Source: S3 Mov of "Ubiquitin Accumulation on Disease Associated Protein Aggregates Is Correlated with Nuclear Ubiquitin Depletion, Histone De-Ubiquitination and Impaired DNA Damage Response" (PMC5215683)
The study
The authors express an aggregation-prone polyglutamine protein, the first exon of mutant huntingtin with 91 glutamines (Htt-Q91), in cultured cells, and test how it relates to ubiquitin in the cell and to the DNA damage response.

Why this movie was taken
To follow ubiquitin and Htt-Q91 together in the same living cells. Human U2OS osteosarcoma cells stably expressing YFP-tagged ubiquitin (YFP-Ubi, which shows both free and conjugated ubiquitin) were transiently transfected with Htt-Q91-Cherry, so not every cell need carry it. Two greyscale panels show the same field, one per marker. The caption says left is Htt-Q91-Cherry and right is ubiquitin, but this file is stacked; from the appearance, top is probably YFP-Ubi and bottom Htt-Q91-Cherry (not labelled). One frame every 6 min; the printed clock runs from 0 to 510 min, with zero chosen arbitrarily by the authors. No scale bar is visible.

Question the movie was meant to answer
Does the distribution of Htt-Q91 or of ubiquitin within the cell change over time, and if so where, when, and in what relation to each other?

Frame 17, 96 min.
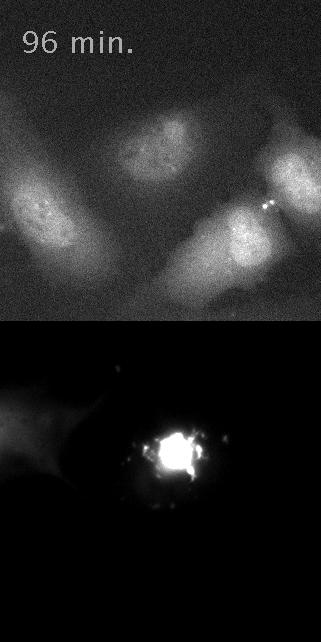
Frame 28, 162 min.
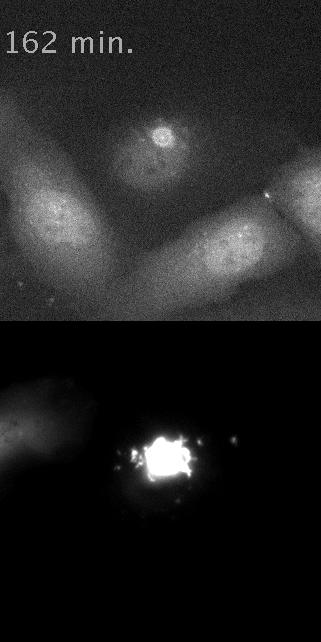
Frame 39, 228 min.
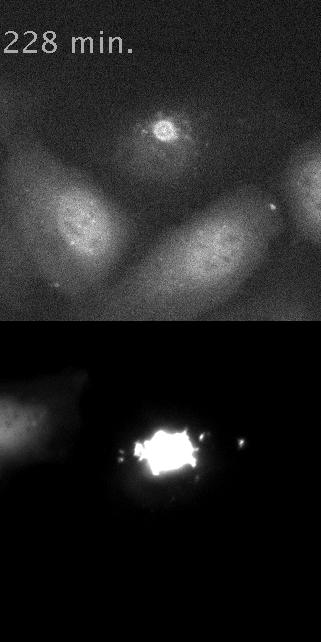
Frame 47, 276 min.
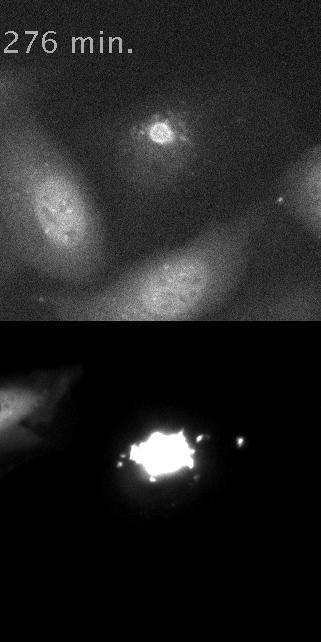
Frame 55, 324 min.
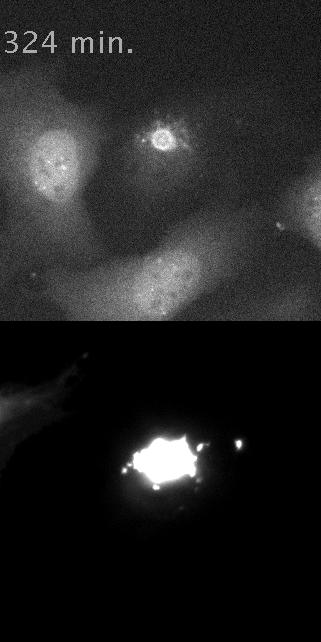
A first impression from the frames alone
Most nuclear YFP-Ubi loss comes late, as the shell levels off or after. Seen and recorded in the notes: the shell builds by about 120-204 min, whereas most nuclear loss follows about 190 min and ends near 300. Neighbouring nuclei stay bright. Inference: a simple nucleus-to-shell transfer would make the two mirror each other, so the later loss probably has another destination or cause: surrounding puncta, diffuse cytoplasm, degradation, weakened nuclear import, envelope leakage, or a stress response that strips ubiquitin from histones. Total signal falls only modestly.

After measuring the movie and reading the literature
Nuclear ubiquitin fades after the inclusion's coat builds
In the one cell that can be followed, ubiquitin coats a new huntingtin clump first and leaves the nucleus roughly half an hour later, with the two processes overlapping rather than the loss waiting until the coat is finished.

This rests on one cell. The tests that would settle the cause (z-integrated amounts, a leakage reporter, a histone-ubiquitin sensor, more cells) cannot be run, and the in-plane balance I tried did not close.

In that cell diffuse huntingtin collapses into a juxtanuclear clump at about 42 min. The clump is first dark in the ubiquitin channel, so the later coat is not red bleed-through. The first reader proposed that the coat builds by 120-204 min and most nuclear loss comes after about 190.

The order is right; the strength is not. Nuclear brightness has lost 26% of its eventual fall at 96 min, 54% at 162 and 69% at 192, and is nearly done by 252. The coat stands at 43, 76, 88 and 95%. Every nuclear region tried had lost 60-75% by 192 min. The nucleus trails by about 33-36 min, and 24-45 min across all variants. The processes overlap.

The nuclear outline widens by about a quarter. With hand outlines, brightness times area stays flat until about 168 min and then falls. With automatic or constant areas it falls steadily. The claim that the loss is truly late is therefore undecided. Some nuclear dimming also precedes the aggregate, and recently divided neighbours dim early before levelling.

Cause is inference. A lag does not demand another destination. If the inclusion lowers a shared pool, histone ubiquitin, which turns over within minutes, would follow it down, as proteotoxic stress is known to do. Extra ubiquitin protects the nucleus, and fixed cells with inclusions lose histone ubiquitin. But turnover that fast predicts little delay unless the pool itself drains slowly.

Leakage remains a serious rival. The authors find about half of inclusion-bearing nuclei disrupted, while another group saw deformation without rupture beside cytosolic aggregates. In the single 53BP1 cell the nuclear edge disappears within one or two frames; here it lasts over two hours. That argues against prompt gross rupture, not late leakage, and the 53BP1 movie clock disagrees with Fig 6.

The paper already says accumulation on the aggregate was followed by depletion from the nucleus, and Fig 1A shows this cell. GFP-ubiquitin is also trapped abnormally at huntingtin inclusions. None of the four other movies opened can repeat the measurement. What remains new is a lag, half-times and a warning about nuclear area, in one cell.

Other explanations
1. Nuclear widening, flattening or focus change shapes the early dimming (0.4 as a contributor, not exclusive). For: area up about 25-30% by 144 min. Against: it cannot explain the later fall; under all three area assumptions content drops 27-34% between 168 and 240 min.
2. Envelope rupture or leakage, as main or joint cause (0.3). For: the authors count about 50% disrupted nuclei with inclusions against about 10% without (Fig 6), and interpret S6 as leakage. The pause at 144-180 min and the fall after it could be a late rupture. Against: in 1 of 1 aggregating 53BP1 cell the nuclear edge is lost in 1-2 frames, whereas the YFP-Ubi edge and nucleolar holes persist over 2 h. Weakness: the S5 printed clock (342 min) conflicts with Fig 6 (19 h), so that interval may be 3-6 or about 10-20 min; 53BP1 is also a different protein. PMC11329780 reports deformation without rupture next to cytosolic aggregates, which disagrees with the source paper.
3. Direct one-to-one nucleus-to-shell transfer (0.1). Against: the curves are offset.
4. Bleaching, bleed-through or saturation (0.05). Against: neighbours stable later, dark aggregate, few saturated pixels. For: the pre-aggregation drop and early neighbour dimming.
5. Degradation of YFP-Ubi or dying cell (0.1): signal within 50 px falls about 20% from its peak; weakly constrained.

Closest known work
NEAREST: PMC5215683 (opened): same cell and same order; new here are only half-times, a 24-45 min lag, and the caution about nuclear area, n = 1 cell.
PMC1613237 (opened in passages): limited ubiquitin equilibrium; proteotoxic stress shifts ubiquitin from nucleus to cytosol with histone deubiquitination. Same mechanism proposed; proteasome inhibition or heat, not an inclusion.
PMC5780509 (opened in passages): GFP-Ub is irreversibly trapped as a ring round huntingtin inclusions, unlike endogenous ubiquitin. Same ring; warns the reporter may distort amounts; no nuclear time course in what was read.
PMC11329780 (opened in passages): nuclear polyQ aggregates rupture the envelope, cytosolic ones near it deform without rupture; no ubiquitin time course in what was read.
PMC3404089 (not opened, abstract opening only): aggregates usually not ubiquitinated when first formed.

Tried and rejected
- Ellipse auto-fit after about frame 33: areas jump between 1538 and 5146 px.
- First background box: overlapped this cell's lamella; replaced.
- Neighbour nuclei as a bleach correction: confounded by post-mitotic spreading.
- S1 as an aggregate-free control: its cells divide and nuclei dim as they spread, so it cannot show that an interphase nucleus stays bright; it also shows dimming without Htt.
- Signal within 50 px as a balance: mitotic glare and widefield halo.
- S6 as a leakage clock: saturated, inspected only. In the first cell much green stays concentrated in the distorted nucleus.
- S5 as a timed comparison: movie clock and Fig 6 hours disagree, so only frame counts are used.
- Bootstrap interval: too narrow to mean anything beyond pixel noise.

